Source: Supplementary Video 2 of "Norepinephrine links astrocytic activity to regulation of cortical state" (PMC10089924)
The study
The authors use in vivo two-photon imaging, electrical recording and drugs in the visual cortex of awake, head-fixed mice that can run on a wheel, and ask how astrocyte calcium relates to arousal (pupil diameter, running), norepinephrine and the activity of neurons.

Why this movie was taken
It is an example of dual-colour imaging of both cell types at once, with no drug or stimulus (spontaneous activity). Neurons express GCaMP6f (hSyn promoter, gray) and astrocytes express jRGECO1b (GfaABC1D promoter, magenta), both by virus; each gets brighter when calcium rises. Some neuronal signal can bleed into the red channel. One merged panel, layer 2/3, field about 410 × 410 µm, scale bar 100 µm. A ten-minute recording, averaged 10-fold and lightly median filtered, 87 frames, so roughly 7 s per frame (estimated; no clock is printed). Pupil and running are not shown.

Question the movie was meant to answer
How does calcium in neurons and in astrocytes change over time in the same field, and is there any relation between the two?

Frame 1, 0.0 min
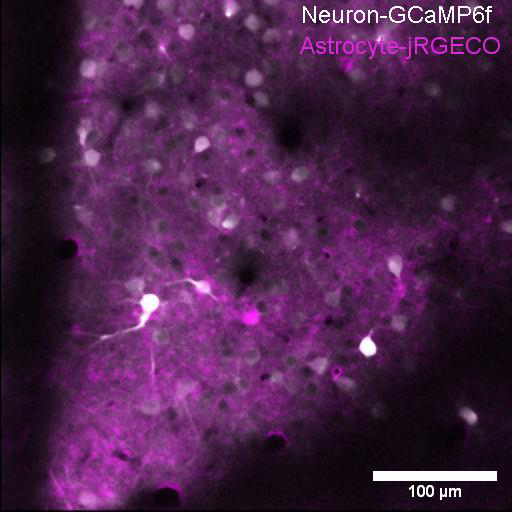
Two interlocking cell populations share this patch of layer 2/3. Neurons report firing through GCaMP6f, because action potentials open voltage-gated channels and calcium floods the soma and dendrites. Astrocytes report through jRGECO1b; their calcium comes largely from internal stores and in other work rises over seconds, often across many cells at once, when arousal makes locus coeruleus axons release norepinephrine onto α1 receptors. The recording asks whether the two signals move together without any imposed stimulus.

At the start, neuronal activity looks sparse and uneven: a few somata are intense, one with its dendrite filled, while many others are faint or ring-shaped, as expected when the indicator stays out of the nucleus. The brightest could be firing strongly or simply expressing more GCaMP6f; only change over time will tell. Astrocytes form a nearly continuous mesh of fine processes around dark, unlabelled or quiet somata, their endfeet rim several vessel lumens strongly, and one compact, jRGECO-rich soma stands out. So bright a mesh, endfeet included, could be heavy expression or a network already carrying raised calcium. One frame cannot separate these, so I do not take it as a resting baseline. The dark margins are probably shadows of overlying vessels rather than silent tissue. Each frame pools about 7 s, so single spikes are lost, and red signal in bright neurons may be bleed-through.

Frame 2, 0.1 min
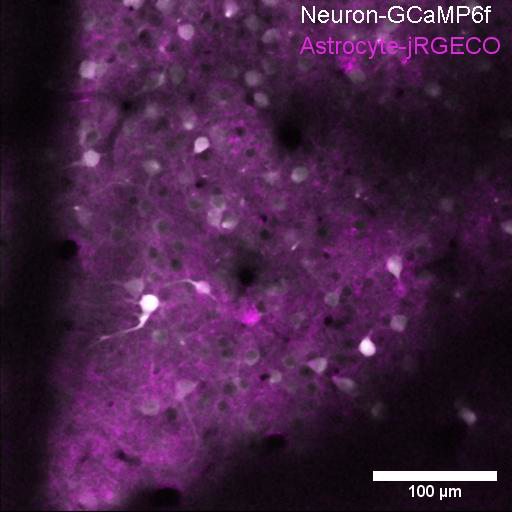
Astrocyte calcium is falling across the whole field, so the recording probably opened during or just after a network-wide astrocyte event and not at rest. Within about 7 s jRGECO1b drops by some 13% across the field, in the lower-left mesh, the centre, the right side and the upper field alike, while overall GCaMP6f drops only about 5%. Endfeet fall furthest: the rims around at least four separated vessels lose roughly 20–40%. Pumping of calcium back into stores after a shared release would give this pattern. A start-of-scan change in the indicator is a weaker explanation, since it should dim all compartments by a similar fraction.

Some depth shift contributes, because one vertical neurite below the strongest neuron fades and fine neurites at the lower-left corner vanish. It could exaggerate the loss of a rim, but it does not easily dim mesh and endfeet everywhere together.

The most intense neurons and the compact jRGECO-rich soma remain bright. GCaMP6f decays within about a second after a brief burst in other work, so these neurons are probably strong expressers, chronically calcium-loaded or firing persistently. What drove the astrocytes lies before the first frame; norepinephrine is a candidate that this movie does not report.

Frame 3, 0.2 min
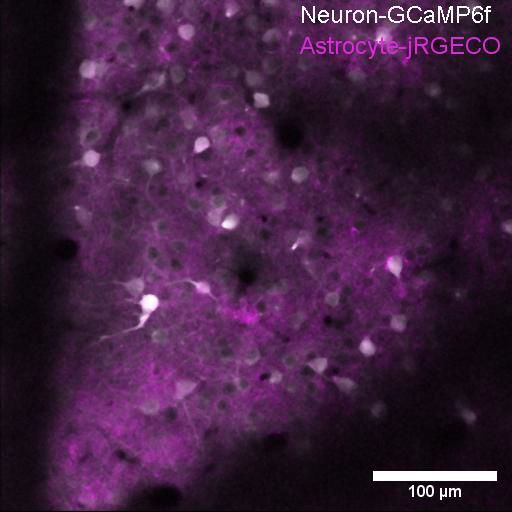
Astrocytes continue to recover from their raised starting level, and only scattered sites change against that fall. jRGECO1b is now about a fifth below the first frame across the field, the lower-left mesh by about a quarter, and the vessel rims have largely lost their brightness. The drop from this step is smaller than from the last, as expected of a transient decaying over some 10–15 s while calcium is pumped back into stores or out of the cell.

The compact jRGECO1b-rich soma dims along with the network and now looks ragged, with signal extending into nearby fine processes. Calcium may be falling in the soma while its processes stay active, but a slight depth shift could also expose this arbor.

Neurons change individually, not together. One soma in the central cluster brightens, plausibly from a burst of firing, while the bright neuron at lower right dims. That neuron also loses its upward process, so movement may contribute. The strongest neuron with its filled dendrite is steady, which argues against a large shift of the whole plane. The population as a whole shows no matching fall, so the astrocyte decline is not simply local firing switching off.

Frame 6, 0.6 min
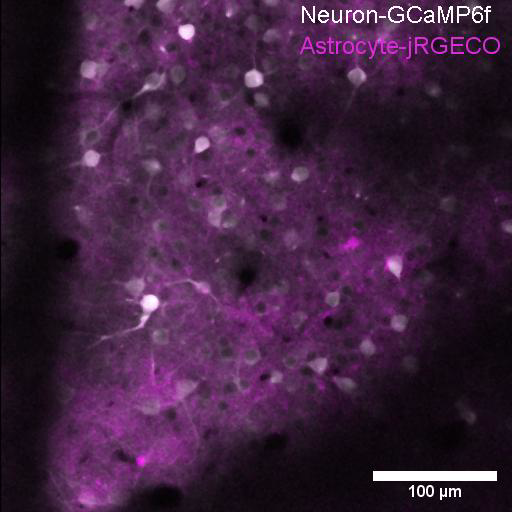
Individual neurons take turns being active, while the astrocyte network finishes settling and new calcium rises appear only in small, separate patches. The mesh pauses near 0.3–0.5 min and by 0.6 lies about a quarter below its starting level. At 0.3 min the brain is displaced enough to bring long neurites into view at lower left, yet the mesh does not jump, so a depth change alone does not brighten it much.

The central soma I suspected of bursting stays bright into the next frame and then falls back beside steady neighbours, which supports a real firing episode. Because GCaMP6f decays faster than these frames, it probably fired repeatedly. Activity then appears in the upper field: one soma brightens first, followed by others nearby. At least two of these also show their dendrites, as expected if action potentials spread back into them and open calcium channels. Their loose grouping in time could reflect shared input, but movement may expose some of these neurites.

Among astrocytes, the compact soma near the centre fades into diffuse process signal, while one small spot beside a lower-left vessel lasts two frames and a new patch appears abruptly near the bright right-hand neuron. These are probably local store-release events, of the spot-like, spontaneous kind described in awake mouse visual cortex (PMC4632942). They lie away from the newly active upper neurons, so local coupling is not evident.

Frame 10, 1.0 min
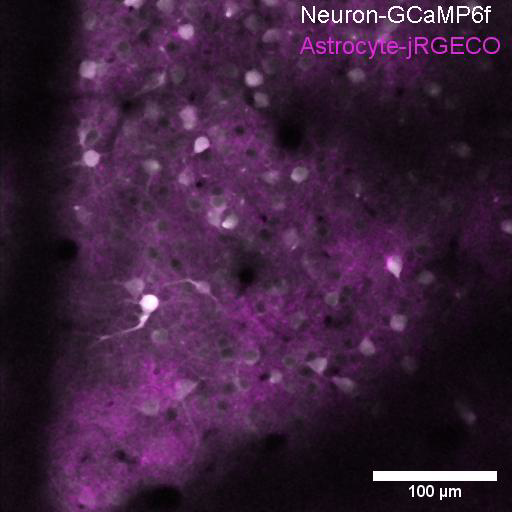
Two local astrocyte events now play out in similar ways above a network that has gone quiet, while neurons continue to fire in staggered episodes. The mesh levels off from 0.7 min, some 28% below the first frame, so the high starting state has ended. The compact jRGECO1b patch near the bright right-hand neuron persists for one more frame, then gives way to a weaker, wider haze tens of micrometres across. The spot beside the lower-left vessel fades more gradually, over about 20 s, also leaving diffuse signal around it. This is about the size of one astrocyte's territory, so calcium is probably falling in the soma or a thick branch while fine processes stay raised, as I suggested for the first compact soma. Lasting many seconds fits store release, though small depth shifts could blur these patches too.

Among neurons, one cell of the central cluster peaks at 0.8 min, the upper member of the upper pair fades and then fires again at 0.9, and a neuron above them brightens for just one frame. The strong top neuron dims, rebounds fully at 0.8 and then falls away. These offset timings suggest separate firing episodes. The astrocyte mesh around the newly active cells shows no clear rise, so local coupling remains unsupported.

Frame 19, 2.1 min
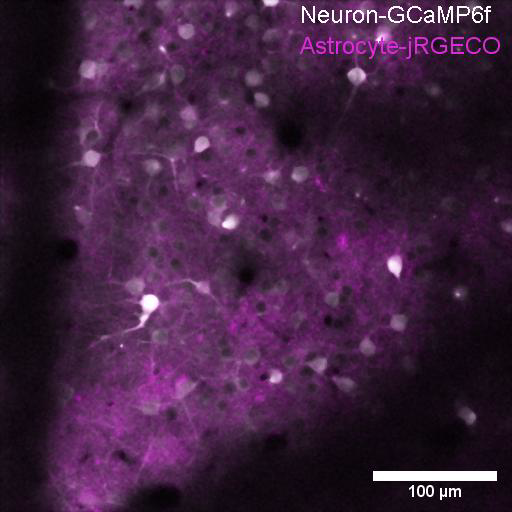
Several astrocytes raise calcium almost together, the first clustered local onsets in this recording. Within about 10 s, at 1.3–1.4 min, compact jRGECO1b signals appear in two probable somata roughly 50 µm apart, in a third near the central vessel and in a small spot at lower left. They have no bright counterpart in GCaMP6f, so bleed-through is unlikely. The upper astrocyte peaks at 1.6 and spreads into ragged branches as its centre weakens, its neighbour stays bright for about 30 s before fading slowly, and the third is brief. No travelling wave is resolved. The mesh elsewhere only drifts up by about 7%, mostly after these onsets, which looks like a slow climb out of the quiet phase and not a surge. A weak common input, perhaps norepinephrine, could push only the most excitable cells over threshold for store release, but coincidence remains possible.

Neurons still take turns: a left-edge cell and the central-cluster cell brighten after the astrocyte onset, the bright right-hand neuron rises at 2.0 min, and an upper-right neuron lights up late with its processes. The round neuron beside the upper astrocyte stays steady, so local firing does not obviously explain that astrocyte's rise.

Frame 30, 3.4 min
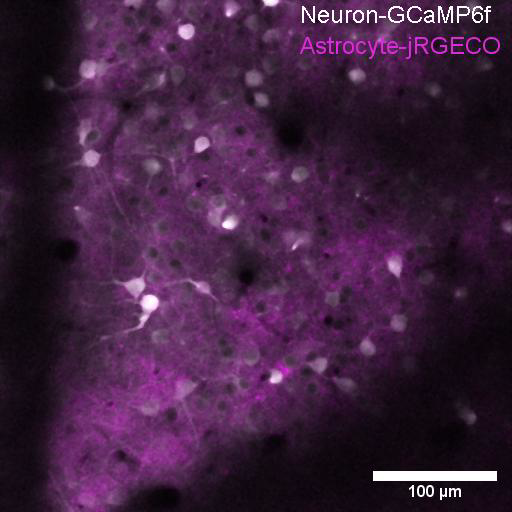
Astrocyte calcium returns to single-cell events, so the near-synchrony around 1.4 min did not recruit the wider network. The upper astrocyte breaks into a few branch spots and fades; its lower neighbour also loses its compact signal, leaving diffuse process signal. Meanwhile a lower-left spot shows at 2.2 min, a patch left of the central vessel peaks at 2.4 min and wanes over 10–20 s, another flares near a lower-left pyramidal-shaped neuron at 3.1 min, and one with branches appears beside the bright lower neuron at 3.3 and peaks at 3.4. These separated onsets favour local store release over a strong norepinephrine surge.

The upper neuron pair fires in sequence, and the central-cluster cell falls, flickers and peaks again. Around 3.3–3.4 min more neurons are bright at once than in the preceding minutes, including the neighbour of the strongest neuron, whose dendrites now show, yet the mesh stays within a few per cent of its level.

The newest astrocyte patch accompanies brightening of its adjacent neuron, a possible local link. However, that neuron was also bright at 2.2–2.3 min without such a patch, so coincidence remains plausible.

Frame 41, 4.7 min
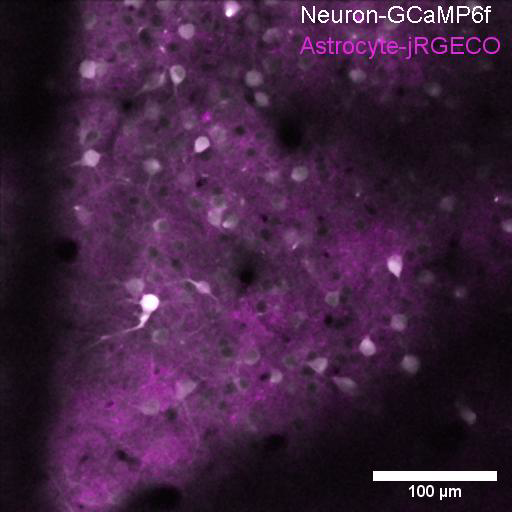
Astrocyte calcium remains local, and one site now repeats itself. A small jRGECO1b spot above the steady upper neuron begins faintly at 3.8 min, peaks at 4.0, is gone by 4.2 and returns within a few micrometres, faintly at 4.5 and clearly at 4.7. Release followed by store refilling and receptor recovery could probably produce such repeats, although a shifting plane could also re-expose the site.

Near the lower neuron, the 3.4 min patch gives way to branch specks by 3.6 as that neuron dims. At 4.2 a spot returns close by without the neuron brightening, which weakens the local link I raised. The steady neuron below the upper spot does not change during either appearance.

Neurons still fire in staggered episodes. The upper-right cell and its process stay bright from 3.6 to 4.0 min. At 4.3 the upper member of the upper pair and the round cell below the upper vessel brighten together; by 4.4 the pair's lower member has taken over while the round cell stays bright, perhaps through shared input. This is one of the busiest moments for the neurons so far, yet the wider astrocyte mesh is, if anything, slightly lower. All three cells fall by 4.7, when others take over.

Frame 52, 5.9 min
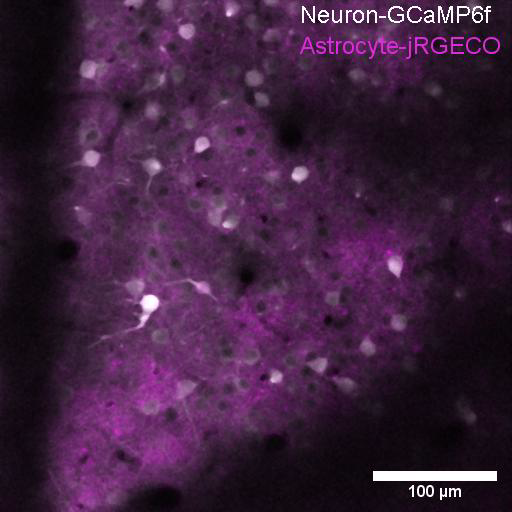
Astrocytes still signal mostly one site at a time, and the recurring upper spot now resolves as a sustained event. Its jRGECO1b signal strengthens to a peak near 5.0 min, weakens from 5.2 and is nearly gone by 5.4, while the steady neuron below barely changes. That is about 50 s, long enough for store release and reuptake, and needs no local firing. As it fades, a lower-left patch is at its strongest near 5.2–5.4 and then disperses into wider process signal. Another site, between the central vessel and the bright right-hand neuron, peaks at 5.6, and a spot beside that neuron's soma shows at 5.9. Beneath these, the whole mesh swells by only about 6% near 5.1–5.2 and settles again by 5.9. That could be a weak shared drive, but it is far from a strong noradrenergic surge, and no wave spreads.

The neurons' clearest changes are separate episodes. The lower-right neuron, dim for most of the recording since its bright start, doubles at 5.0–5.1 and falls again, so it can still become active. One round cell below the upper vessel brightens briefly at 4.9, dims, then rises strongly from 5.5 and is fading but still bright at 5.9, probably from repeated firing. The astrocyte mesh around it does not follow, which again argues against simple local coupling. One member of the upper pair, meanwhile, has dimmed to a faint ring.

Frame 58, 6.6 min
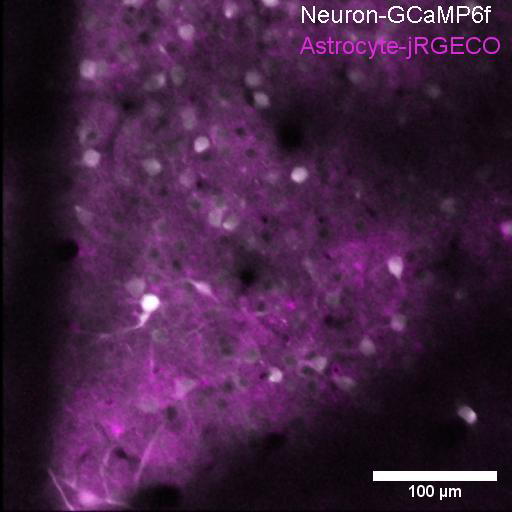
The astrocyte network begins to rise together, after several minutes of isolated events. A lower-left spot builds from about 6.0 min and specks beside the central vessel join at 6.3, both still active at 6.6. Then, in one step, jRGECO1b climbs about 11% across the field and more than half of the tissue area gains over 10%, upper field as well as lower left, with two vessel rims brightening early. Overall GCaMP6f does not rise with it.

The brain also shifts in this frame: long neurites appear at lower left and the strongest neuron loses part of its dendrite, perhaps because the mouse moved. A similar displacement at 0.3 min exposed the same neurites without lifting the mesh, so I read the rise as calcium and the shift as a possible sign of movement. In head-fixed mice, running precedes astrocyte calcium by several seconds, probably through noradrenergic input (PMC10278990); a shared drive of this sort fits, but running is not shown.

Neurons still take turns: an upper cell peaks at 6.2, an upper-right cell at 6.4, and the round cell below the upper vessel dims before rebounding at 6.5. A soma at the right edge flares at 6.4 in both GCaMP6f and jRGECO1b, so it may be a neuron with bleed-through or one lying against an active astrocyte.

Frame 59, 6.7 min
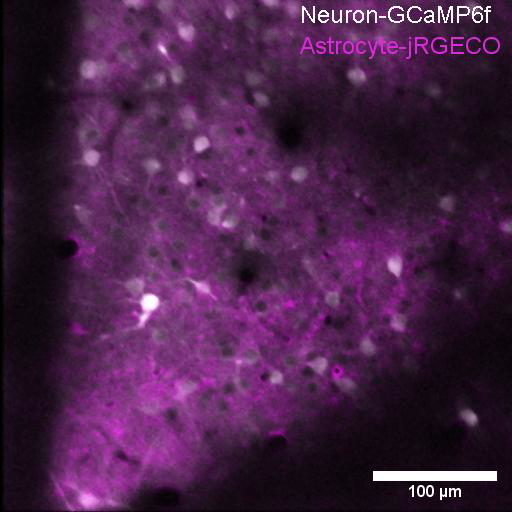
The astrocyte network is now in a field-wide calcium rise. jRGECO1b stands about 27% above its level at 6.5 min, more than nine tenths of the tissue area takes part, and the lower-left mesh, the centre, the right side and the upper field climb in the same two frames, with no wavefront resolved at this frame rate. Such breadth and speed fit a diffuse signal reaching many cells at once better than calcium passing from cell to cell. Norepinephrine is the likely candidate: in mice, astroglial activation during locomotion and vigilance is lost when their α1A receptors are deleted (PMC7710743). The movie does not report it.

Endfeet join in. Rims around at least four separated vessels rise to roughly 1.6–2.3 times their usual level. Two of them had not changed at 6.6, when displacement was greatest, so exposure by a depth shift is unlikely to be the main cause. The compact lower-left spot meanwhile blurs into its raised surroundings.

Neurons do not rise as a group: an upper-left soma brightens while the round cell below the upper vessel falls, probably as its firing slows, and the number of active neurons is ordinary. The right-edge soma fades back to mainly GCaMP6f, which favours its being a neuron.

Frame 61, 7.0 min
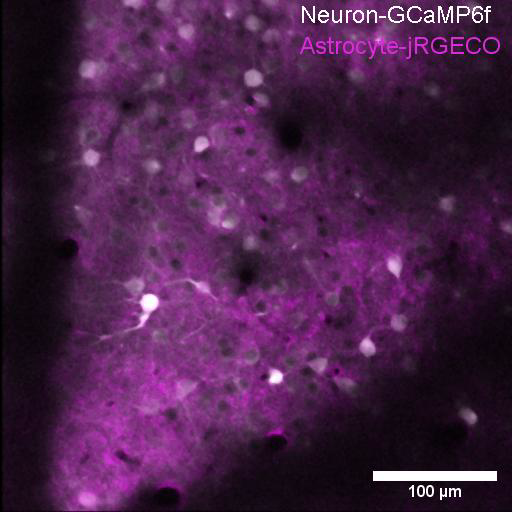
The astrocyte rise reaches its peak, about 30% above the level at 6.5 min across nearly all of the tissue and about 35% in the lower-left mesh, and holds there from 6.9 to 7.0 min. The depth of the plane meanwhile recovers: the strongest neuron regains its long dendrite and the lower-left neurites fade. Calcium stays high as displacement shrinks, so the rise is not an effect of focus. It now fills fine processes diffusely, with fewer compact hot spots, as expected if store release is under way in most cells at once.

Endfeet take part on their own schedule. Two vessel rims that brightened early are already waning, while two along the lower edge are still growing, to about 2.5 times their usual level. Calcium in endfeet is therefore raised all round the vessels of this field, a position from which astrocytes could influence vessel tone, though no vessel response is shown.

Neurons are more active in places, but not collectively. A lower-central soma brightens sharply at 6.9 and holds, a neighbour to its right builds along with its process, and an upper cell strengthens, while the upper-right cell fades. Overall GCaMP6f stays within a few per cent of its level, so local firing does not readily explain so broad an astrocyte rise.

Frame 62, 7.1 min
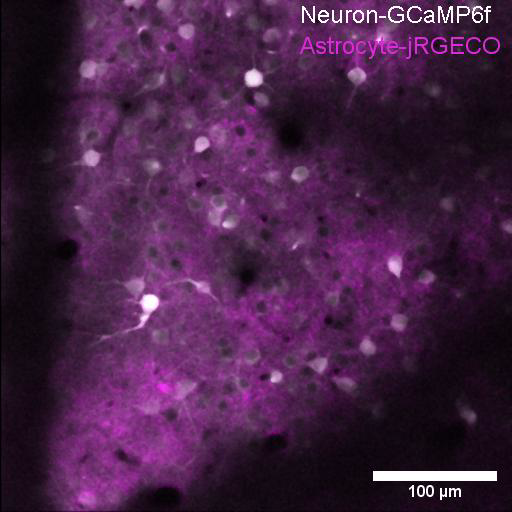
The astrocyte network has passed its peak and is losing calcium, while one site rises against the fall. jRGECO1b drops by about a tenth in one frame, to some 19% above the level at 6.5 min; the lower-left mesh and the lower vessel rims fall fastest and the right side more slowly. Reuptake into stores, once the drive or the stores are spent, would give this decline.

A compact spot flares next to the lower-left pyramidal-shaped neuron, near where a patch flared at 3.1 min. That neuron's soma barely changes, so neither its firing nor bleed-through readily explains the spot. The shared drive may have brought this site late to its release threshold, perhaps through IP3, but this is a guess, and a small depth shift, suggested by neurites changing below that neuron, might help expose it.

Neurons move in opposite directions. The lower-central soma falls sharply, so its firing probably slowed, and its right-hand neighbour dims as its process fades. Meanwhile the upper cell strengthens and the upper-right cell brightens with its process. The network's fall does not track any one neuron.

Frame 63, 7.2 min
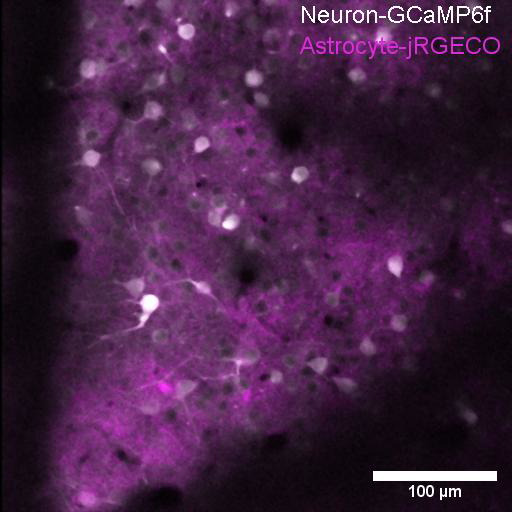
The astrocyte network keeps falling, with two compact sites now standing out above it. jRGECO1b is down to about 12% above its level at 6.5 min and the endfoot rims have almost returned to theirs, so whatever drove the shared rise is wearing off or the stores can no longer sustain it. The right side of the field lags behind the lower left.

The jRGECO1b spot beside the lower-left pyramidal-shaped neuron stays bright for a second frame while that neuron's soma barely changes, which supports prolonged store release over a passing depth artefact. A second spot strengthens to its right, where only faint specks were visible before. Release in single cells can thus outlast the network event.

Neurons hand activity over again. The upper cell drops sharply and the upper-right cell dims with its process, while the central-cluster cell and the round cell below the upper vessel brighten, probably through renewed firing; their steadier neighbours argue against a simple focus change. A branching neurite near the second spot, and another below the left-edge cell, appear abruptly, so some depth shift continues and could help expose that spot. The mesh around the rebounding neurons does not visibly follow them.

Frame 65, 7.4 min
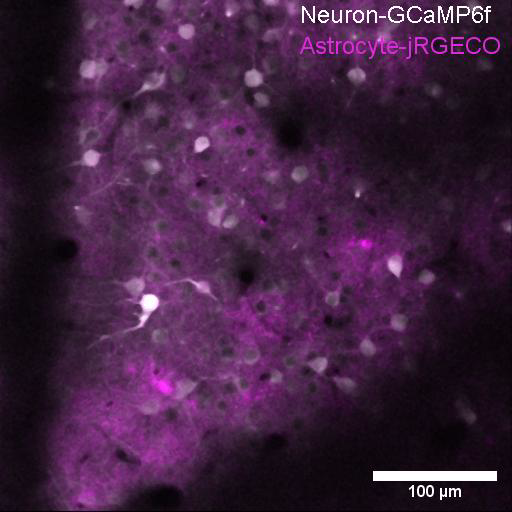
The field-wide astrocyte rise is nearly over, and calcium is concentrating into strong local events on a falling network. jRGECO1b is within a few per cent of its earlier level by 7.4 min, about 50 s after the rise began. The site beside the lower-left pyramidal-shaped neuron instead grows over both steps into an elongated patch with nearby specks, as if release is spreading from a soma or thick branch into its processes. A second site, up and left of the bright right-hand neuron, appears at 7.3 min and intensifies by 7.4. Both adjacent neurons stay steady, so neither local firing nor bleed-through explains these rises. Lingering receptor drive could be tipping individual cells into store release after most have stopped, but that is a guess. The second spot noted at 7.2 weakens as its branching neurite vanishes, so depth shift probably helped expose it.

Neurons end their episodes separately: the round cell below the upper vessel drops by 7.3, the central-cluster cell only at 7.4. An upper-left cell brightens with its processes, though a neighbour fades, so movement may contribute.

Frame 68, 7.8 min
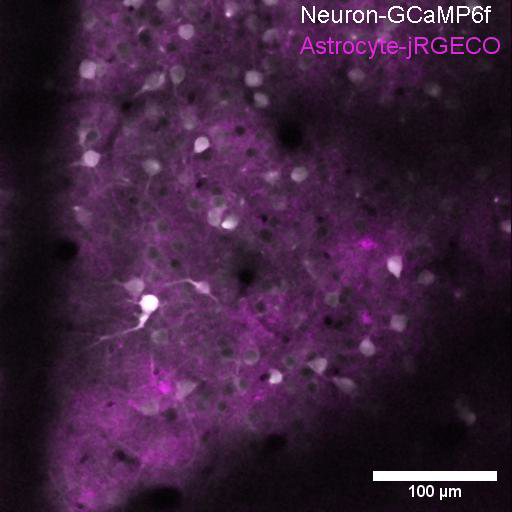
Strong local astrocyte events are winding down, and the network around them has dropped slightly below where it stood before the shared rise. By 7.8 min jRGECO1b in the mesh is about 6% under its 6.5 min level. Depleted stores or faster pumping after a large release could leave such an undershoot, and the mesh was similarly low at 0.7–1.0 min after the high start.

The jRGECO1b site beside the lower-left pyramidal-shaped neuron holds through 7.7 min, then shrinks to a small core with a thin process by 7.8. The site up and left of the bright right-hand neuron stays compact through 7.7 and dims at 7.8, leaving haze in the fine processes below it. Calcium is probably being pumped back into stores in the thick compartments first, the pattern seen in earlier events.

A third spot starts faintly below that site at 7.6 and strengthens through 7.8. The neuron about 20 µm below it brightens only at 7.7 and is already dimmer by 7.8, so its visible episode does not clearly start the astrocyte rise.

Neurons again hand over: the round cell below the upper vessel brightens by 7.7 and falls, while the central-cluster cell and a lower-central soma brighten together only at 7.8, without an obvious mesh response. Neurites appearing at lower left at 7.8 suggest some continued depth shift.

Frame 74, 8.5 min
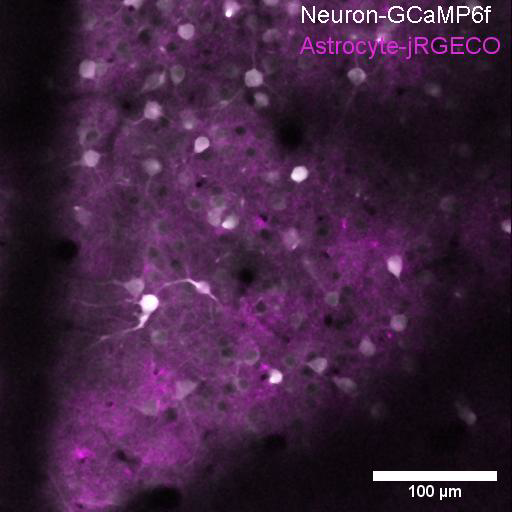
The astrocyte mesh reaches its lowest level and then recovers, while local store release goes on at new sites. jRGECO1b bottoms out at 8.0–8.1 min, almost 10% below the level before the shared rise, and is back near that level by 8.5. In other work astrocytes respond weakly to a second run soon after a first, with store depletion and receptor inactivation as the proposed cause (PMC10278990); this low phase could reflect such recovery, but responsiveness is not tested here. It does not silence single cells.

Left of the round cell below the upper vessel, a jRGECO1b spot appears at 7.9 min, peaks around 8.0 and is gone by 8.5. About 45 µm below it, a second starts near 8.0, swells into a soma-sized patch by 8.3 and shrinks by 8.5. These overlapping events could be neighbours coupled by gap junctions or ATP, but independent release fits too. Another spot flares in the lower-left mesh at 8.4, and the older patch beside the pyramidal-shaped neuron disperses into haze.

The central-cluster neuron beside the second patch has already dimmed by 7.9, before that patch begins, and rebounds only at 8.3, though its 7.8 episode could have contributed with a delay. This neuron and the lower-central soma fall and rebound together, suggesting shared input. Elsewhere neurons take turns: an upper cell peaks at 7.9–8.0, its lower neighbour at 8.3 and the round cell at 8.4.

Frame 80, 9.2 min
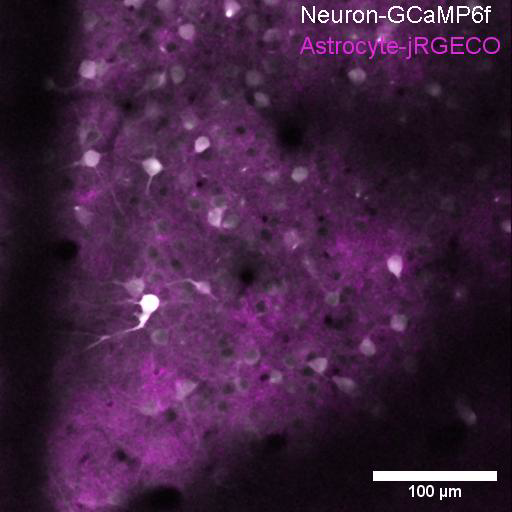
The astrocyte network climbs gently out of its low phase, and local events fade into it or restart. Mesh jRGECO1b rises by about 5% from 8.5 to 9.2 min in all regions together, ending only slightly above its level before the shared rise. So slow and small a change is unlike the abrupt step near 6.6; stores refilling, weak tonic drive or slow drift could each produce it.

The compact lower-left jRGECO1b spot disperses by about 8.8–9.0, and the patch beside the central cluster shrinks away. A site up and left of the bright right-hand neuron flares at 8.8–9.0, then softens into haze. It lies within a few micrometres of the soma that lit up at 1.4 min and about 20 µm from the 7.3–7.7 site, suggesting repeated store release in the same cell or its neighbour. A left-edge patch appears at 8.8 and persists, while the neurons beside it barely change.

The round, central-cluster and lower-central neurons all dim after 8.5, rebound together at 9.0 to different degrees and fall by 9.2, strengthening the case for shared input. The mesh around them shows no matching pulse. At 9.2, another neuron brightens with its process, probably from renewed firing.

